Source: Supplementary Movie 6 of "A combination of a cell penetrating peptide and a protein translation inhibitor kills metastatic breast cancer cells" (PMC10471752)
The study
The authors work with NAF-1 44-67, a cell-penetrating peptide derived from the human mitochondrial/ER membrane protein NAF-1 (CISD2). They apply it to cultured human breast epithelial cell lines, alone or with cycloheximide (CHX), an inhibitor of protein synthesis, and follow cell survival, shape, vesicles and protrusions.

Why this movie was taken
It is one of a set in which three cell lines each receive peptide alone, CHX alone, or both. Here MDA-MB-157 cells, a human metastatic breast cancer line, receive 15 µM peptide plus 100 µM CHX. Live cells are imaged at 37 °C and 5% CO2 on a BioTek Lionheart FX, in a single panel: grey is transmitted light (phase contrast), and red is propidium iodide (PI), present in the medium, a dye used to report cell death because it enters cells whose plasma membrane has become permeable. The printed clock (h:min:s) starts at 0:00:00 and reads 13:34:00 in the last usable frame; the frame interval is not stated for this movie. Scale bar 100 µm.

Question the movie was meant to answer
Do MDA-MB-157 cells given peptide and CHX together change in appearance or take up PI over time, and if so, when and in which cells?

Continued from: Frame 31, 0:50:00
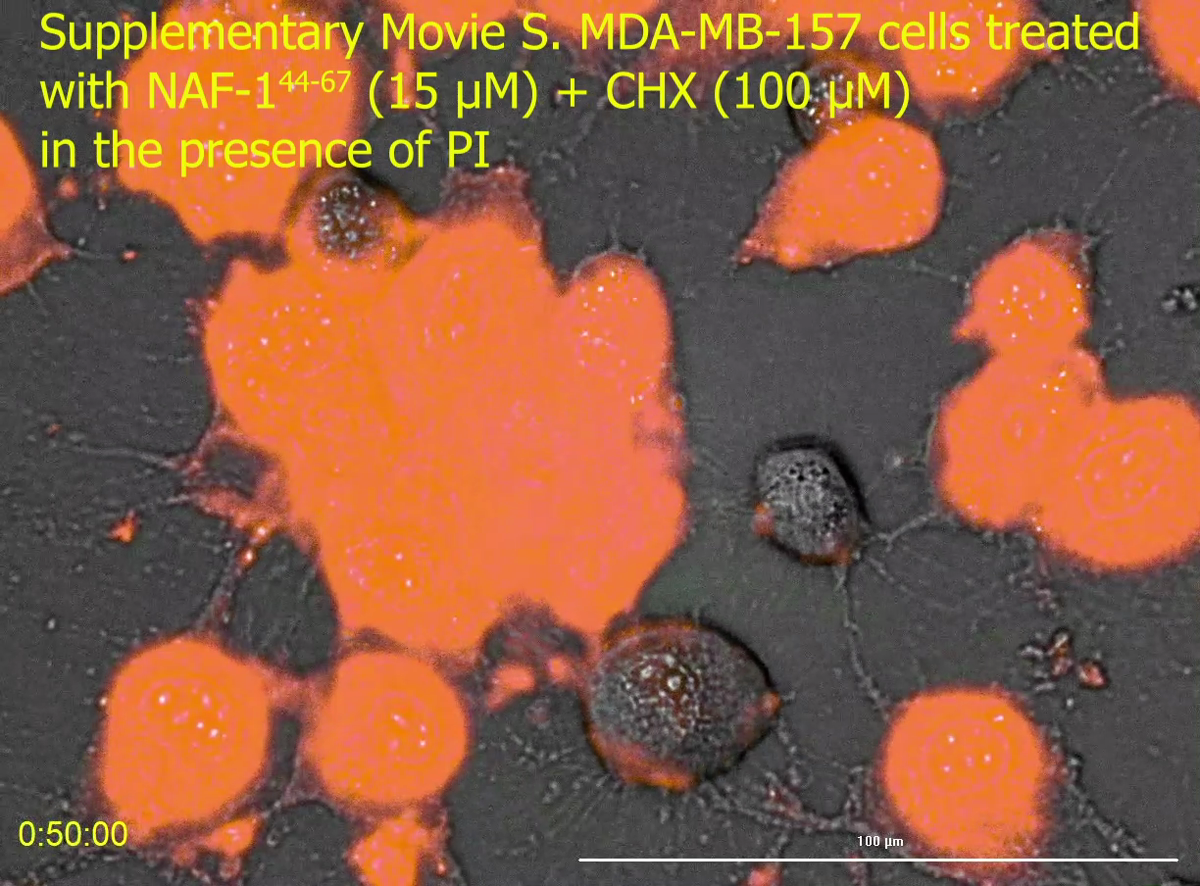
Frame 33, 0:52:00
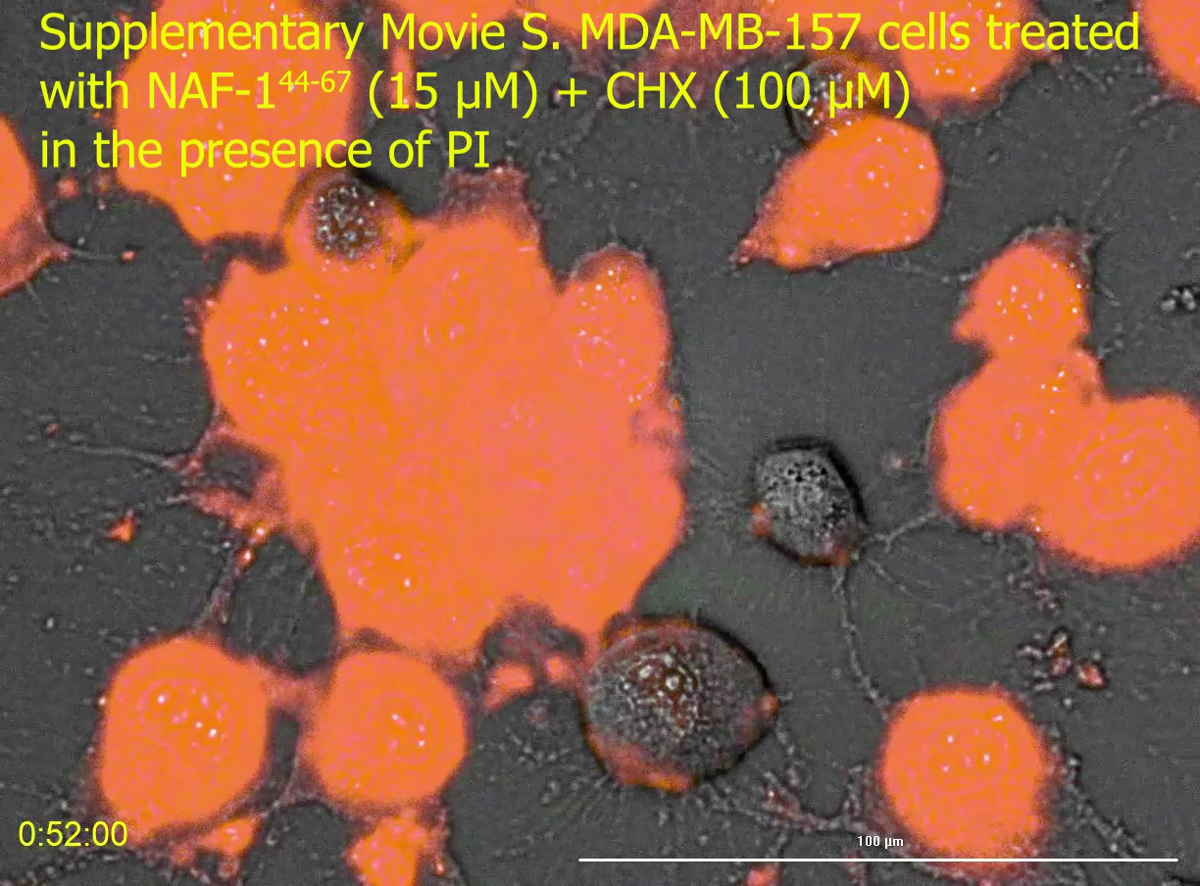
No further barrier gives way over these two minutes: the compact central cell, the lower-centre cell and the small granular cell above the crowded group all still lack a PI-filled nucleus, and none visibly rounds further. The lower-centre cell is not intact, however. Faint PI persists over its nucleolus-like bodies, as it has since about 36 minutes, and hardly rises, so it is probably leaking slowly while repair or a small leak size still limits entry. The two failures just before did not set off an immediate wave. The lower-centre cell lies against the leaked group with its PI fringe essentially unchanged, so contact with permeable neighbours is not enough to open it fully over this interval. Failure probably depends more on each cell's own accumulated damage and capacity for membrane repair, though neither is measured here.

The permeabilized cells keep their outlines and stay in place, so becoming leaky to PI has not yet led to visible disintegration or detachment. Their signal is already saturated, so it cannot show whether they are becoming more permeable.

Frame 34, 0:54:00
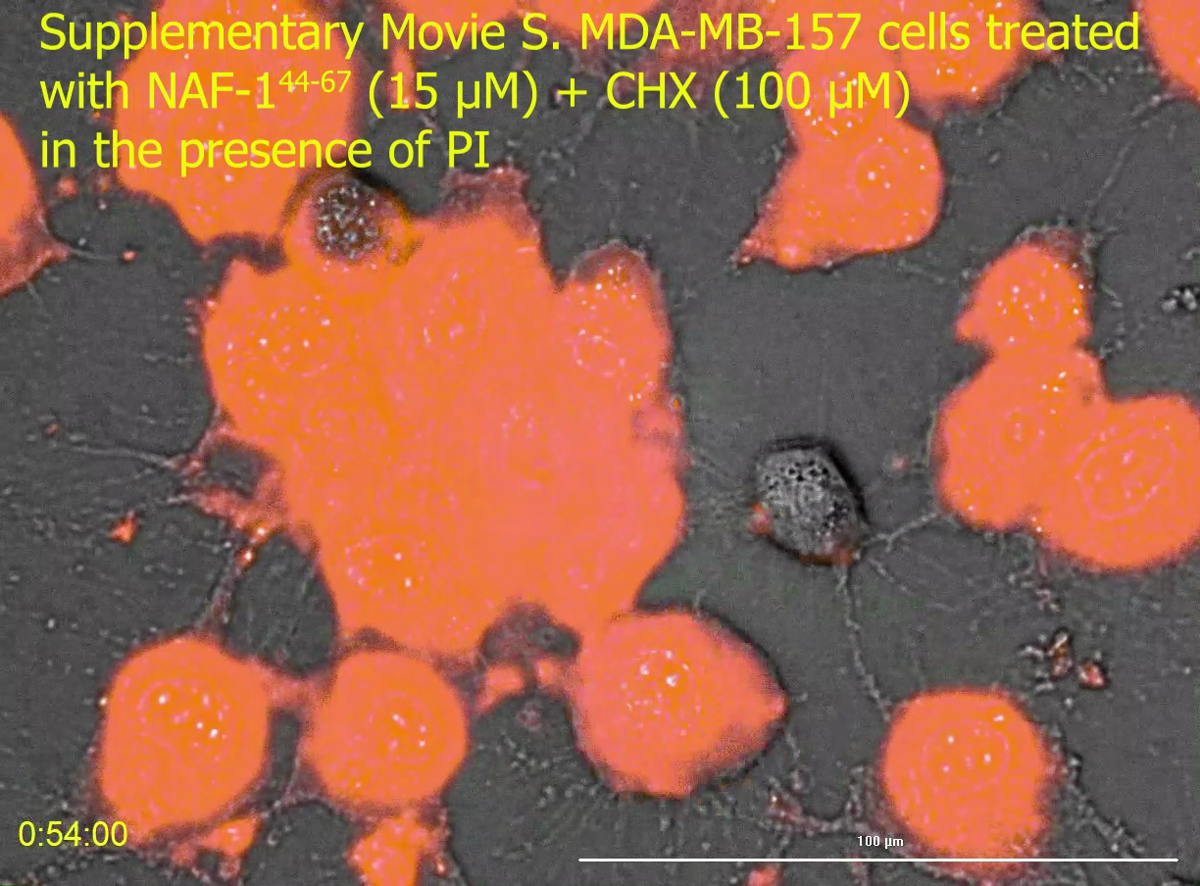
The lower-centre cell's membrane has now failed fully: PI floods its nucleus and spreads through most of the cell body within two minutes, while its outline and flattened-dome shape barely change. A final collapse like the upper-right cell's is therefore not needed for opening. Faint PI had lain over its nucleolus-like bodies for about 16 minutes, so dye was probably trickling in before a larger breach let it load nucleic acids. Its marginal PI appeared about half an hour before this, so the fringe may mark a slow local leak or bound debris, but gave little indication of when the cell would fail.

A compact granular cell above the upper-right casualty, partly hidden by the title and missed in my last list of holdouts, also fills with PI. The cells are separate, so similar accumulated damage is a likelier link than contact. The central cell and the small granular cell above the crowded group still lack PI-filled nuclei.

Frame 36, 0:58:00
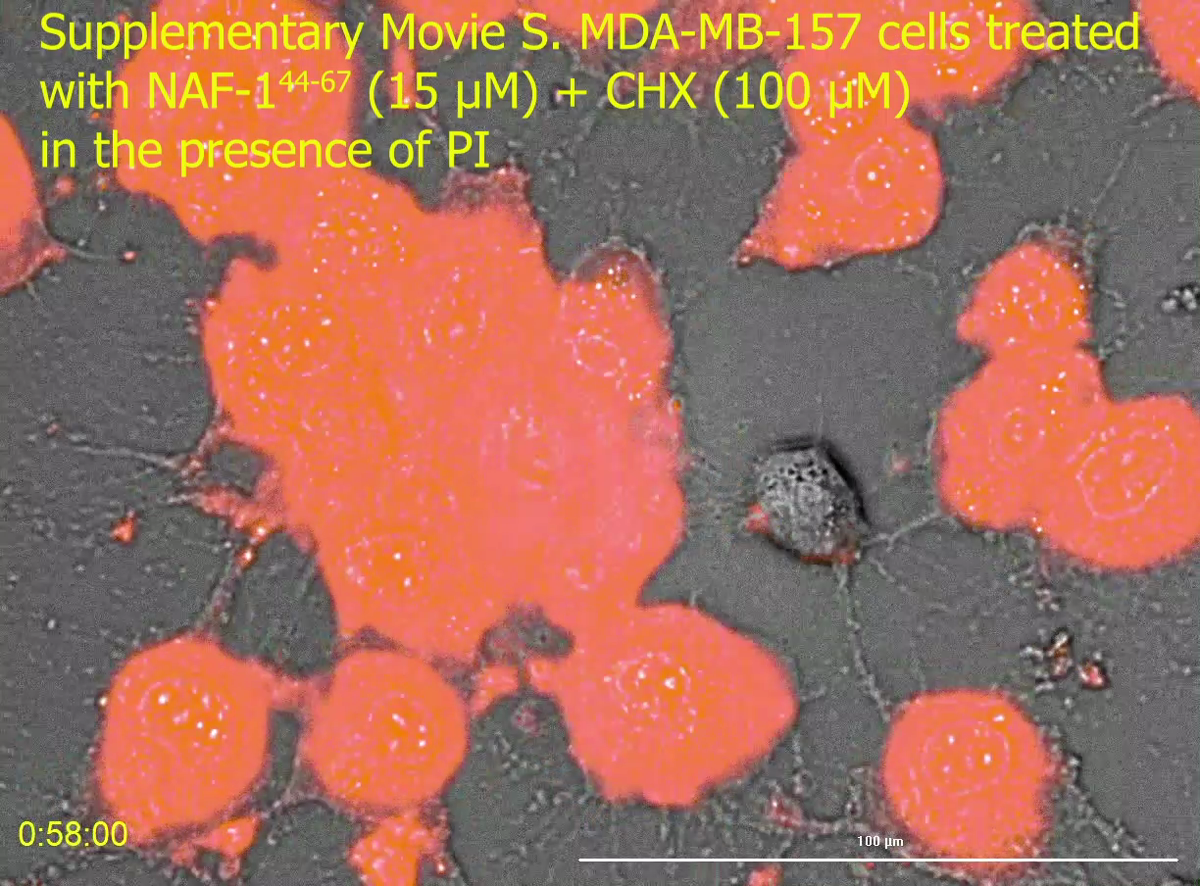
The small granular cell above the crowded group has lost its barrier, leaving the compact central cell as the only clear holdout in view. It goes from a centre with only a light PI tint at 54 minutes, inside a stained rim, to complete flooding by 56, so opening was again abrupt after a long delay. Its tightly packed granules scatter over a wider area as its dark, rounded edge disappears, suggesting that the cell body swelled or slackened as it opened.

The lower-centre cell changes similarly: PI fills its remaining margin, its dark edge fades and its outline broadens slightly by 56, although saturated glow exaggerates the size. Water entry or loss of ATP-dependent cortical tension would explain both cells; the latter fits the active contraction I proposed earlier.

The central cell stays compact, its PI still confined to marginal patches. With permeable cells all around it, its resistance probably reflects lower peptide damage or better repair, not necessarily lasting survival.

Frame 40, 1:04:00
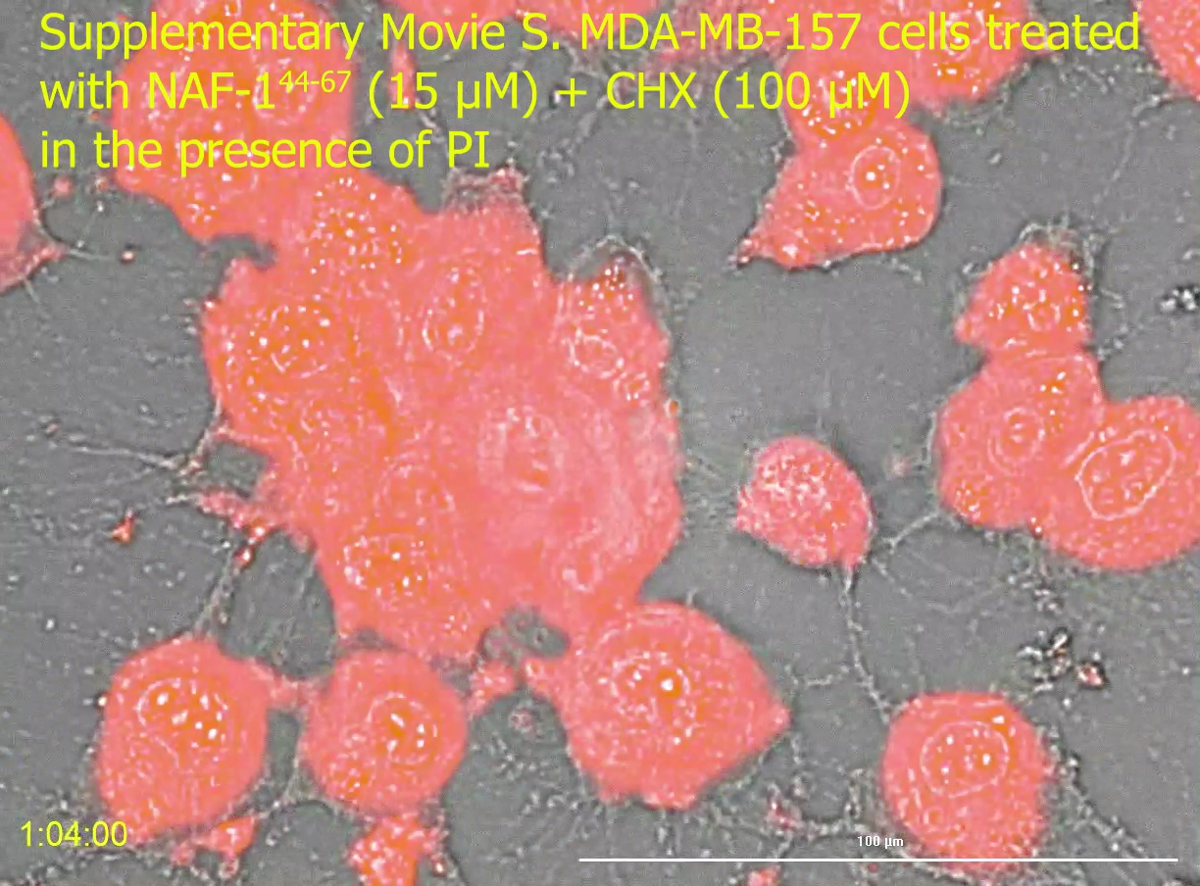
The last clear holdout has opened, so every clearly visible cell is now PI-permeable about an hour into the clock. The central cell stays compact and dark-edged, with PI only in its marginal patches, until 1:02, then floods throughout by 1:04. As in the two cells before it, its dark edge disappears and its outline broadens slightly, probably through water entry or loss of cortical tension. Its thin fibres still anchor it, so opening did not require detachment. Its resistance was therefore delay, perhaps from slower peptide damage or repair that eventually failed.

In already leaked cells, broad, continuous nuclear outlines with nucleolus-like bodies show through the PI, including at the right edge and lower right. This lack of visible fragmentation favours necrosis-like permeabilization in those cells, without proving the pathway. Their PI looks paler, but the background brightens too, so dye or nucleic-acid loss cannot be inferred. This movie alone cannot separate CHX's contribution from the peptide's.

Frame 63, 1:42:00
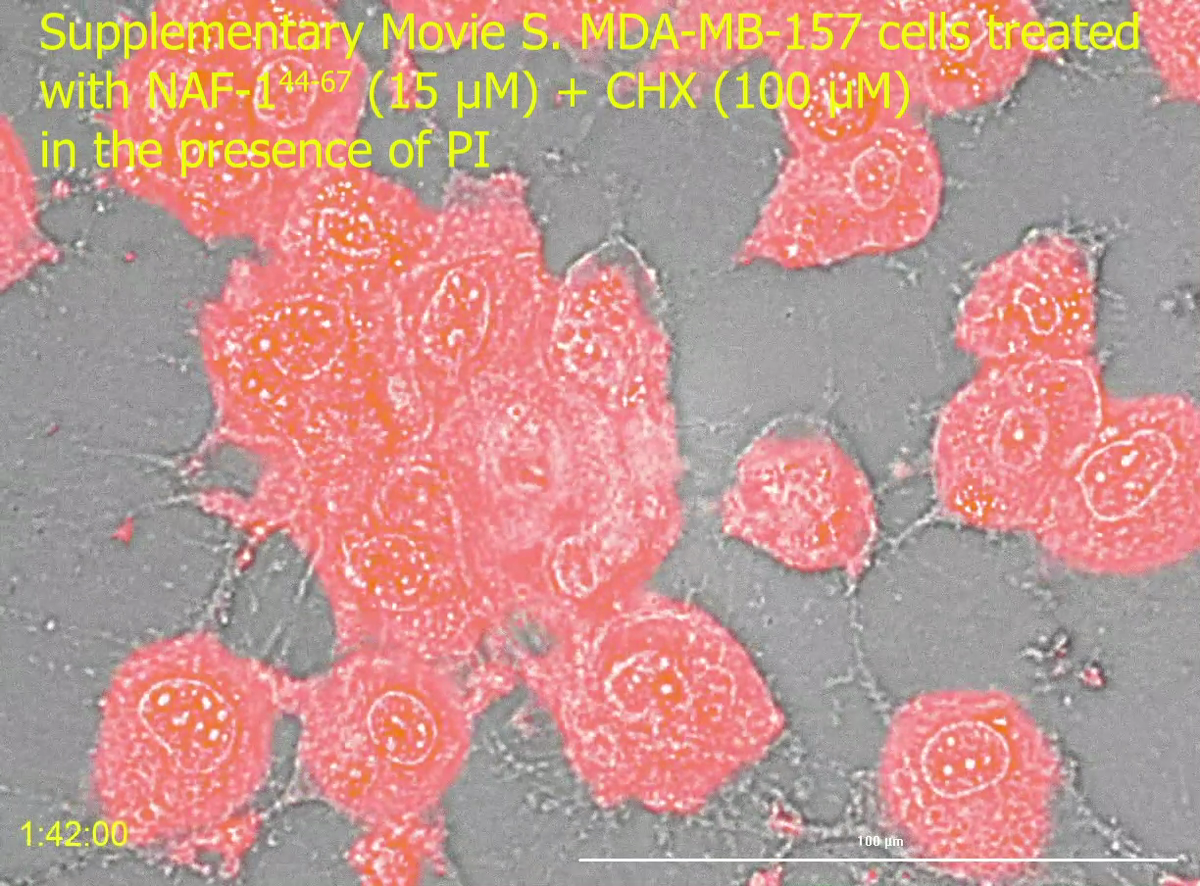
The cells have reached an almost static, post-permeabilization state. Over 38 minutes no clearly visible cell detaches, contracts again or breaks apart, and their outlines and anchoring fibres stay in place. This fits loss of the ATP and ion gradients that drive active movement, with existing adhesions and cytoskeletal remnants holding the bodies in place, though neither energy nor ions are measured. Persistent PI cannot tell whether the membranes remain open, because dye already bound to nucleic acids could stay after resealing.

Nuclei in the lower and right-hand cells keep broad, continuous outlines around nucleolus-like bodies, and a similar oval outline shows at the lower edge of the crowded group. With no visible shrinkage or fragmentation, necrosis-like death remains the better fit, although the pathway is untested. The crisper rims and slightly wider edges come and go with focus, so they do not show further swelling. The granular cytoplasm now showing through the paler PI may be organelle remnants or coagulated protein, but changing contrast prevents calling it new breakdown.

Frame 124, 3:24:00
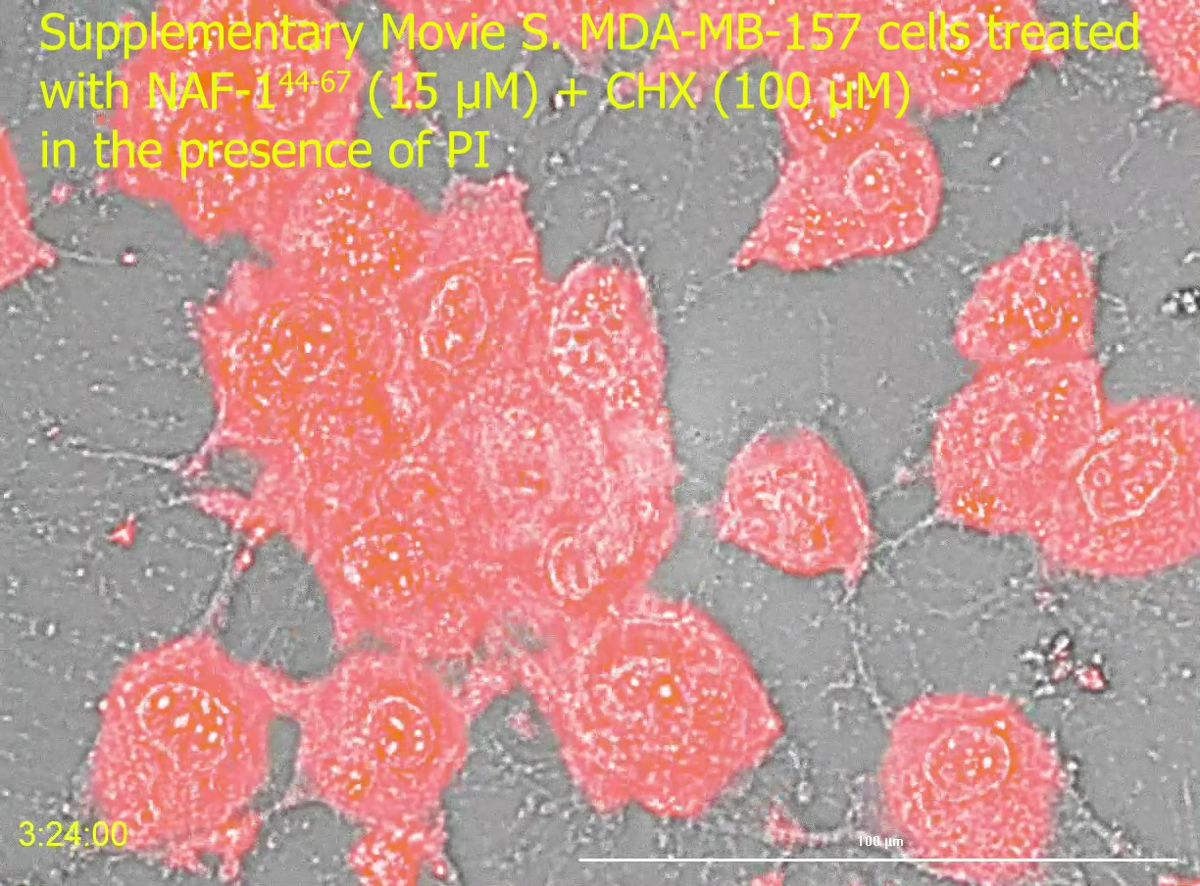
The permeabilized cells remain essentially inert for another 102 minutes. Every clearly visible cell stays attached, with its outline, neighbours and anchoring fibres in place, and none contracts, blebs or regains PI exclusion. Long after opening, cell bodies this stable suggest that cytoskeletal remnants and existing adhesions hold them passively, perhaps helped by coagulated protein, with no active disassembly under way.

Nuclei in the lower and right-hand cells remain unfragmented around their nucleolus-like bodies. Some rims look fainter at the end, but they sharpen and soften with focus, so this is not evidence of nuclear breakdown. The absence of late fragmentation adds modest support for necrosis-like death.

Small, mostly PI-negative specks on the open substrate come and go in step across the field as focus shifts, by up to about twofold, and show no net increase over the interval. They therefore give no evidence that debris is accumulating or that the cells are shedding material.

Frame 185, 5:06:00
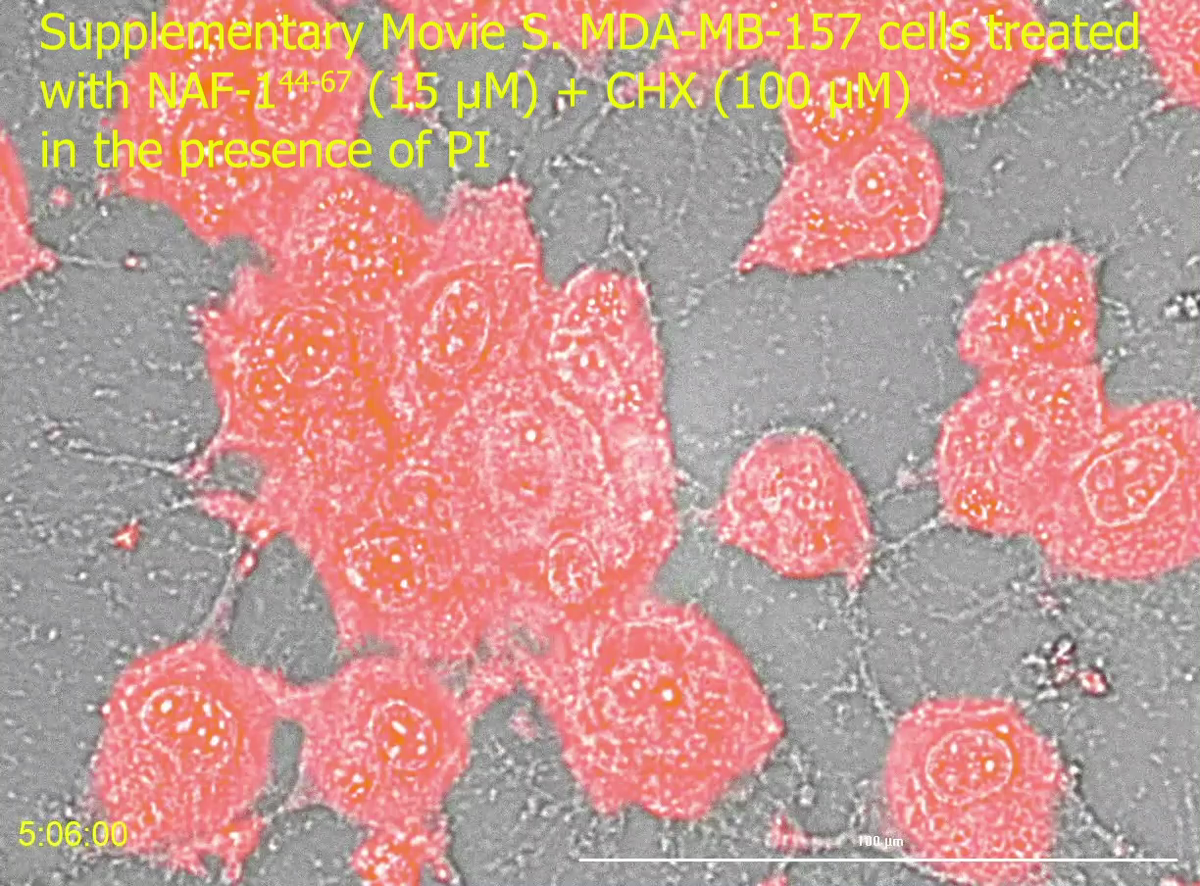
The permeabilized cells stay structurally arrested, about four hours after the last clear holdout opened. Each visible cell keeps its outline, neighbours and anchoring fibres. The droplet-like granules remain clustered, suggesting that coagulated or cross-linked cytoplasm still traps them even without active transport.

PI still fills whole cell bodies, not only nuclei. Because PI also binds RNA, much of the cytoplasmic signal probably comes from ribosomal RNA too bulky or too firmly held to escape, although the saturated display would hide partial loss. Complete nucleic-acid clearance has clearly not occurred.

The right-edge and lower-right nuclei keep continuous rims around nucleolus-like bodies, so any degradation has not visibly dismantled them. One oval nucleus at the lower edge of the crowded group looks better defined, and the central cell's granules look softer, but focus can explain both. Specks on the open substrate become about a quarter more numerous by 5:06 than in earlier views that showed them best, but they have also stopped fading in and out, so focus settling nearer the substrate could explain this as well as new debris. This adds duration, not a new stage, to the necrosis-like picture.

